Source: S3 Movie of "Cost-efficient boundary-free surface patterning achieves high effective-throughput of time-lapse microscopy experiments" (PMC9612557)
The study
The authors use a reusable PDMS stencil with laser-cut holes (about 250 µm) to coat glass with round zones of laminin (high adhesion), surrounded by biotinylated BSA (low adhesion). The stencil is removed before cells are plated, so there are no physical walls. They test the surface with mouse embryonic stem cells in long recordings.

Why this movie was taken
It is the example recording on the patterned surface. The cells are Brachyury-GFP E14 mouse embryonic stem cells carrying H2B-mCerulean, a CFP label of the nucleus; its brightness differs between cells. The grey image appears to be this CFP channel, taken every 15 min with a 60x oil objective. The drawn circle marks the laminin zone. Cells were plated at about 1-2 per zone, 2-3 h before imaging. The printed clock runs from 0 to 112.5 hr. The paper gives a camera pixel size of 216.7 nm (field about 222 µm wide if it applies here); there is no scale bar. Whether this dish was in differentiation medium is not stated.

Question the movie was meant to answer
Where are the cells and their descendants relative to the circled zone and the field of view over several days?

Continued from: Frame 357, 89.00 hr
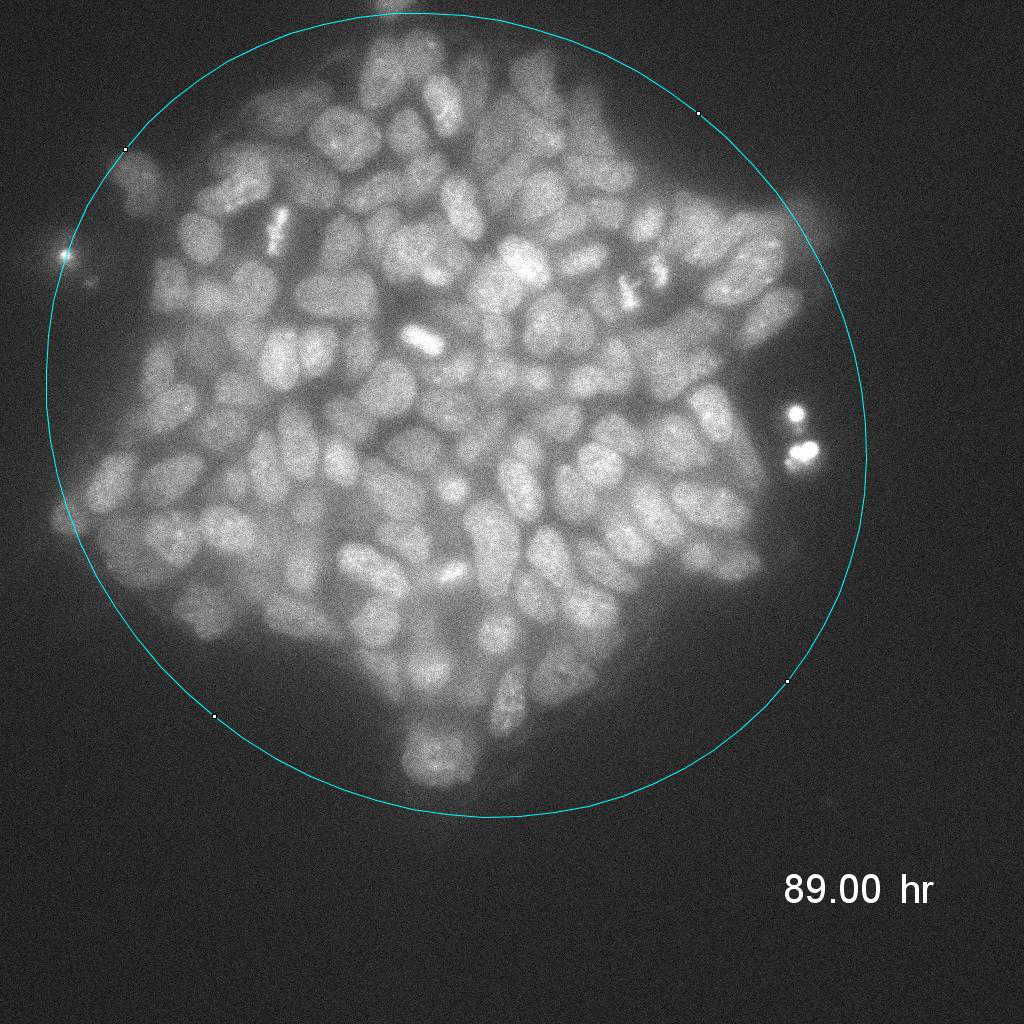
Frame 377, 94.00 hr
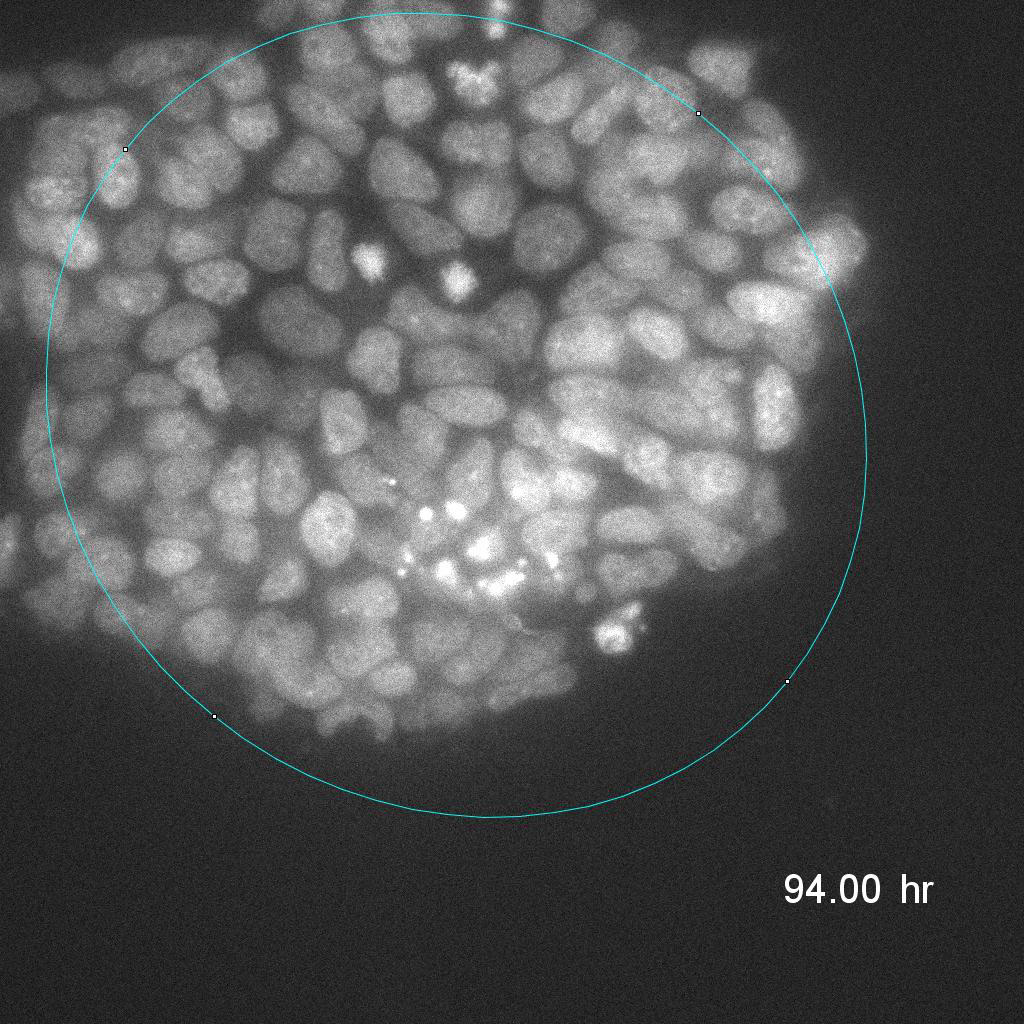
The colony has overrun the adhesive boundary on a broad front, and some descendants now reach or leave the field edge. A dim cell at the border crosses by 89.75 hr and stands almost alone about 15 µm outside at 90.75 hr (paper's pixel size assumed). Others follow by 92.25 hr, and by 94.00 hr a connected band of nuclei lies over BSA. This weakens my push-and-support explanation: the pioneer probably gripped by itself, perhaps on protein or matrix adsorbed there, with E-cadherin-linked neighbours following. On the opposite side, a jutting cell pulls back early and a crescent of laminin stays empty, so spread does not simply fill the zone first.

Nuclei separate more clearly on the crossing side by 94.00 hr, consistent with flattening. Mitosis continues, with a metaphase plate at 91.50 hr and two compact bodies at 94.00 hr that may be telophase sisters. Beaded, probably apoptotic chromatin accumulates in the denser half from 92.25 hr; crowding could contribute, and neighbours may be engulfing fragments.

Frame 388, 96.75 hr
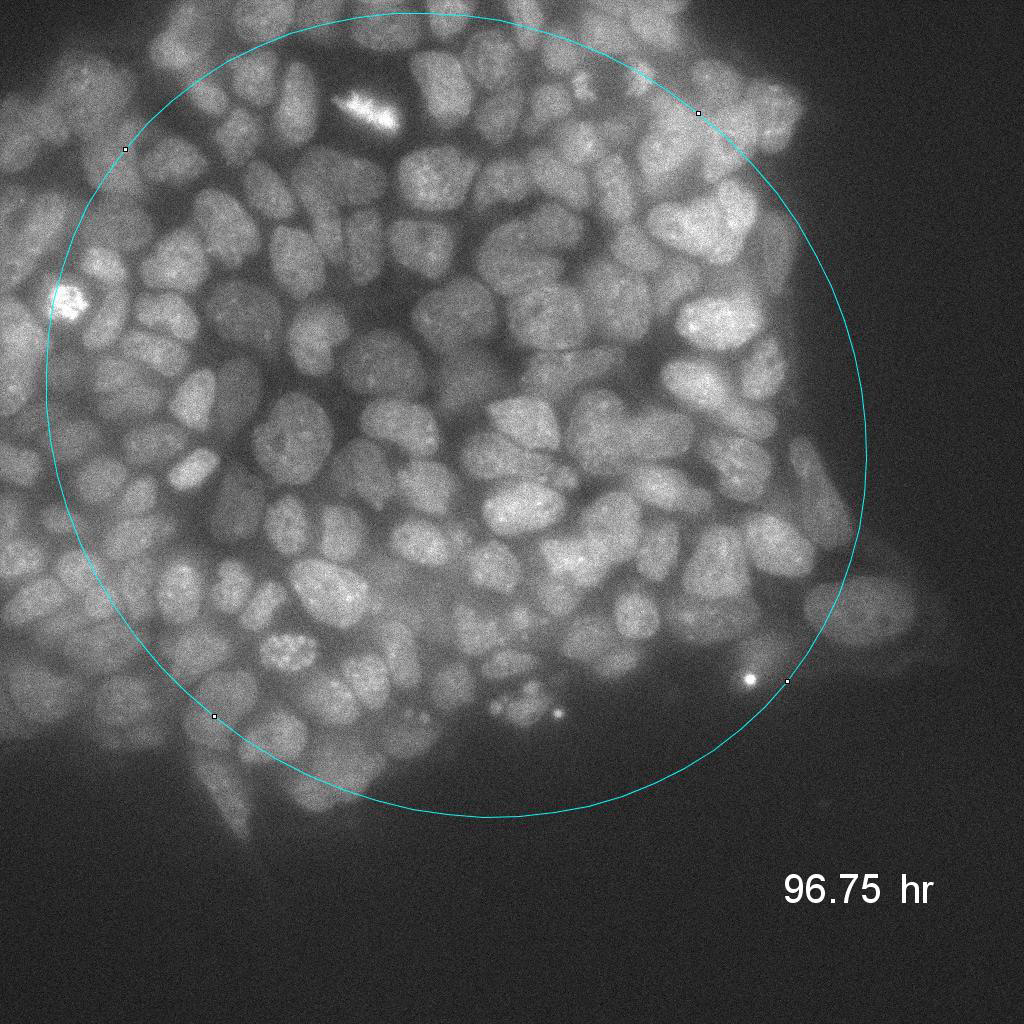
Individual cells are now crawling off the laminin on both sides of the empty crescent, the clearest sign yet that BSA can be gripped. An elongated nucleus juts from the flank by 95.75 hr; by 96.25 hr what is probably the same cell straddles the border, roughly 20 µm further on (paper's pixel size assumed). By 96.75 hr this broad, dim nucleus lies mostly outside within a faint cell-like halo, suggesting flattening rather than pushing by neighbours. At the crescent's other end, a tapered nucleus crosses behind a thin process, while open laminin remains between them.

Division continues: a metaphase plate at 95.50 hr separates into two plates by 95.75 hr, and another stands in a rounded cell at 96.75 hr. The compact bodies at 94.00 hr were probably telophase sisters, since small interphase nuclei replace them by 94.50 hr. Apoptotic beads scatter and dwindle to a few at the margin, probably through shedding or engulfment, though some may have left the focal plane.

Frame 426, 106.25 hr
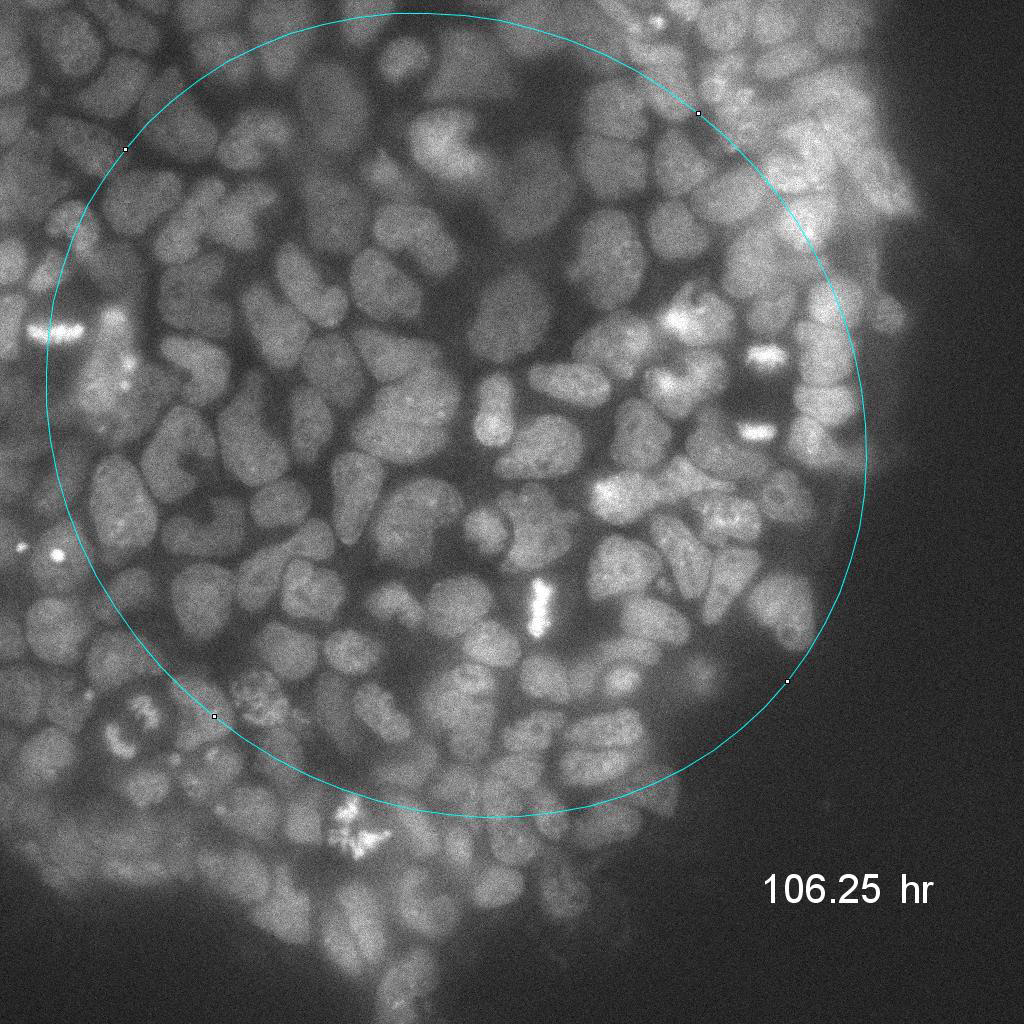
The sheet now crosses the laminin border over a longer stretch, and cells lying over BSA are dividing there. Near the border, just outside it, two condensed chromatin figures stand at 106.25 hr, one ring-like and one clumped, so losing laminin contact does not stop entry into mitosis. Inside, plates separate in anaphase about 16 µm apart (paper's pixel size assumed).

Crossing remains reversible for single cells. The broad nucleus I took for a flattening pioneer is no longer outside by 100.00 hr, so its hold was temporary. Another nucleus stands alone about 13 µm out at 100.00 hr but not at 101.50 hr. The lasting advance is collective: on the formerly exposed side, a wedge reaches roughly 40 µm beyond the border and the field edge, mostly after 103.00 hr. E-cadherin contacts probably stabilise it, while a smaller laminin crescent stays empty.

Many inner nuclei become indented and more separated, possibly from flattening or a changed focal plane. Apoptotic beads appear in bursts, then thin out.

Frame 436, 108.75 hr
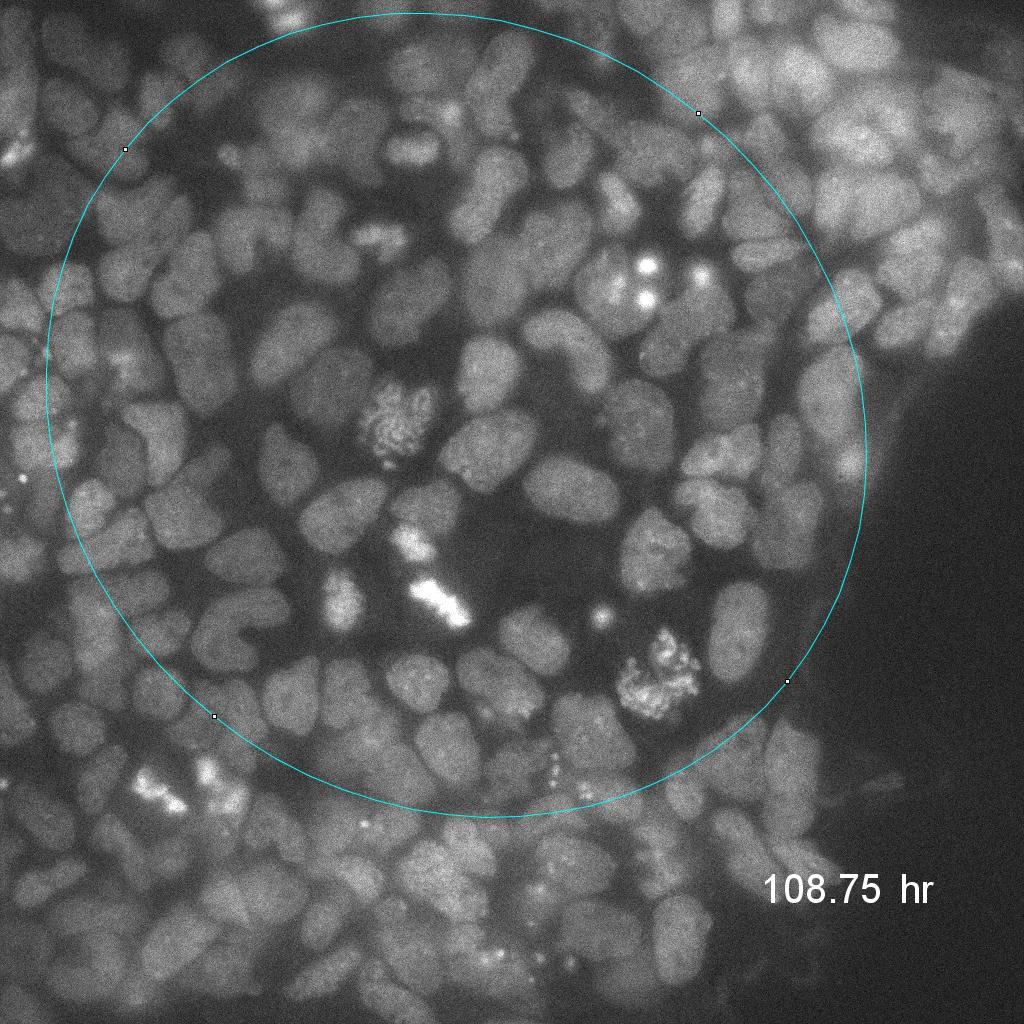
The sheet is turning its isolated footholds on BSA into broad fronts, and more descendants now leave the field. An elongated nucleus leads on the border opposite the earlier wedge at 106.75 hr, and by 108.00 hr a dense group fills in to the field edge, a gain of at least 20-25 µm (paper's pixel size assumed). The wedge's flanks also fill into a wide band, and the laminin crescent shrinks to a strip. Speed differs by cell: a lone tapered nucleus on the neighbouring stretch protrudes at 106.75 hr but is soon back, so E-cadherin-linked followers probably make advances last. A smooth concave edge from 108.00 hr suggests a taut, perhaps actomyosin-rich margin.

Division is carried through on both surfaces. Just outside the border a metaphase plate at 107.25 hr separates into two plates at 107.50 hr, and another pair lies further out at 108.75 hr, so cells over BSA not only enter mitosis but segregate their chromosomes. Two prometaphases stand inside at 108.75 hr. Wider gaps between inner nuclei suggest spreading relieves crowding, though focus may contribute. Round bright bodies near mitotic cells from 108.00 hr are probably apoptotic fragments, possibly engulfed.

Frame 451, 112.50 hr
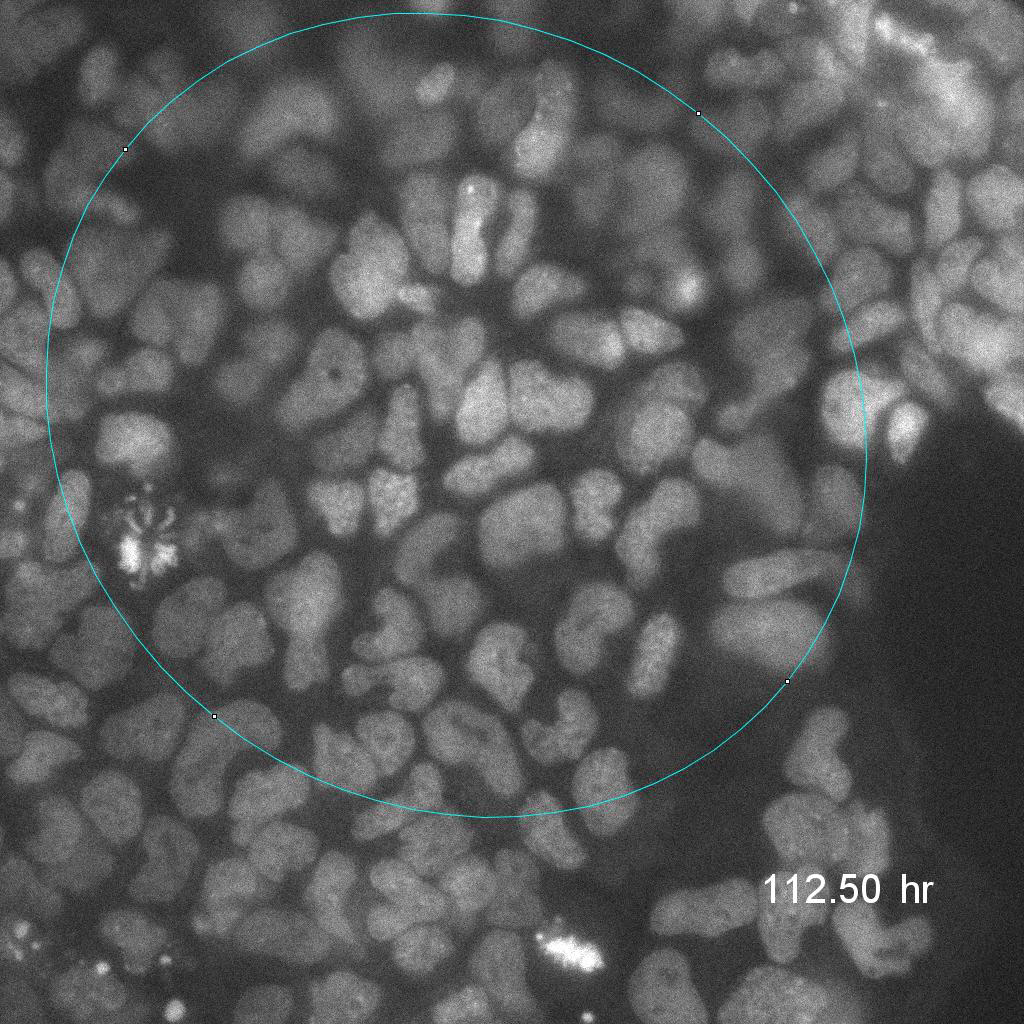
The sheet keeps dividing while its two footholds on BSA widen around the last exposed stretch of border. On either side of the smooth concave margin, nuclei advance roughly 20 µm (paper's pixel size assumed), one group loosening into elongated, bent nuclei. Between them, the cells stay near the border and a gap opens inside it. Crawling with E-cadherin-linked neighbours probably carries the flanks, and thinning the sheet could open that gap.

Mitoses cluster briefly: about five condensed figures stand inside at 110.50 hr, and at 111.00 hr about three cells have just separated their plates. Later one nucleus, granular from about 111.25 hr, becomes radiating chromosome arms by 112.50 hr, suggesting nuclear envelope breakdown and spindle capture. A plate beyond the border shows that mitosis on BSA continues. Round, probably apoptotic bodies persist beside mitotic cells to 110.75 hr, then largely disappear, perhaps engulfed. Many inner nuclei remain lobed, consistent with uneven forces on soft chromatin.

Thus the family stayed essentially within the laminin for about 80 h, then outgrew both zone and field, with roughly two fifths of the nuclear area in view now outside the circle. Weak adhesion outside probably delayed escape, but cohesion also contributed, and this recording alone cannot separate their shares.

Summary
Mouse embryonic stem cells probably grip laminin through integrins and stay together through E-cadherin; only their H2B-mCerulean nuclei are visible here. Two founders began beside the laminin border. The dimmer divided at 7.00-7.25 hr and the brighter at 20.50-21.75 hr; the first founder's inner daughter divided about 16 h after birth. The family then reached about 6 nuclei by 28 hr, 12 by 40.50 hr, 24 by 62 hr, 50 by 74 hr, 85 by 84.50 hr and 120 by 89 hr. Growth looked slow until 62 hr, then doubled in roughly 12 h, near the 11-14 h cycle reported in serum medium [PMC6541595]; overlapping nuclei make early counts low.

A tight mound became a strand that reached into open laminin and snapped back as its leader entered mitosis at 41 hr. Later, leading cells extended and followers filled in, making a fan by 69 hr and a broad sheet by 84.50 hr. Some cells died, probably by apoptosis. Nuclei overlapped the border from about 81 hr, and one lay outside by 89 hr. A connected band covered BSA at 94 hr, and cells there entered mitosis by 106.25 hr and separated chromosomes by 107.50 hr. By 112.50 hr cells filled most of the field.

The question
The movie answers this clearly for the first 80 h and partly afterwards. The founders and descendants stayed within the circle and the field through about 80 hr (0.00, 17.25, 69.00 and 77.50 hr), apart from brief contacts with the border. Slight crossing begins at about 81 hr. At 89.00 hr, with about four fifths of the zone covered, most nuclei are still inside, but one lies beyond the border, cut by the field edge. By 112.50 hr roughly two fifths of the nuclear area in view is outside, and the sheet runs past the field.

In the paper's unpatterned recording (S4 movie), cells also enter from outside; the colony meets the field edge by about 32-33 h and has mostly left by 46 h. That fits better retention here, but one unmatched recording of each kind cannot separate adhesion from cohesion, starting density or chance. Late nuclei cannot all be traced, so immigrants are possible here too. The circle is about 168 by 184 µm at the paper's scale, against 250 µm holes, so the true laminin edge is uncertain.

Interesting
1. Cells hold and complete chromosome separation beyond the marked border (94.00, 107.50 and 112.50 hr). They may deposit their own matrix, BSA may adsorb adhesive proteins, or laminin may extend past the circle. The late crossing is certain, the cause is not. Staining laminin and fibronectin over time, with integrin blocking, would separate these.

2. Advances by single cells often reverse, while broad fronts last longer. The clearest reversal, at 41 hr, coincides with the leader's chromosome condensation; mitotic cells elsewhere weaken matrix adhesion and strengthen contact with neighbours [PMC10104879]. Mitosis does not explain every reversal shown, such as the lost pioneer by 100.00 hr. I am sure of the timing at 41 hr, moderately sure of the pattern. Tagged paxillin and E-cadherin, with mitotic entry blocked, would test it.

3. Some late inner nuclei are strongly lobed or bent (individual cases from about 102 hr, many at 112.50 hr), unlike most at 69.00 hr. Flattening, contractile squeezing or a changing cell state could do this. The shapes are clear by eye, but how common they are was not settled by outline measurements, and focus and the unstated medium limit interpretation. Z-stacks with Brachyury-GFP, lamin staining and myosin inhibition would help.

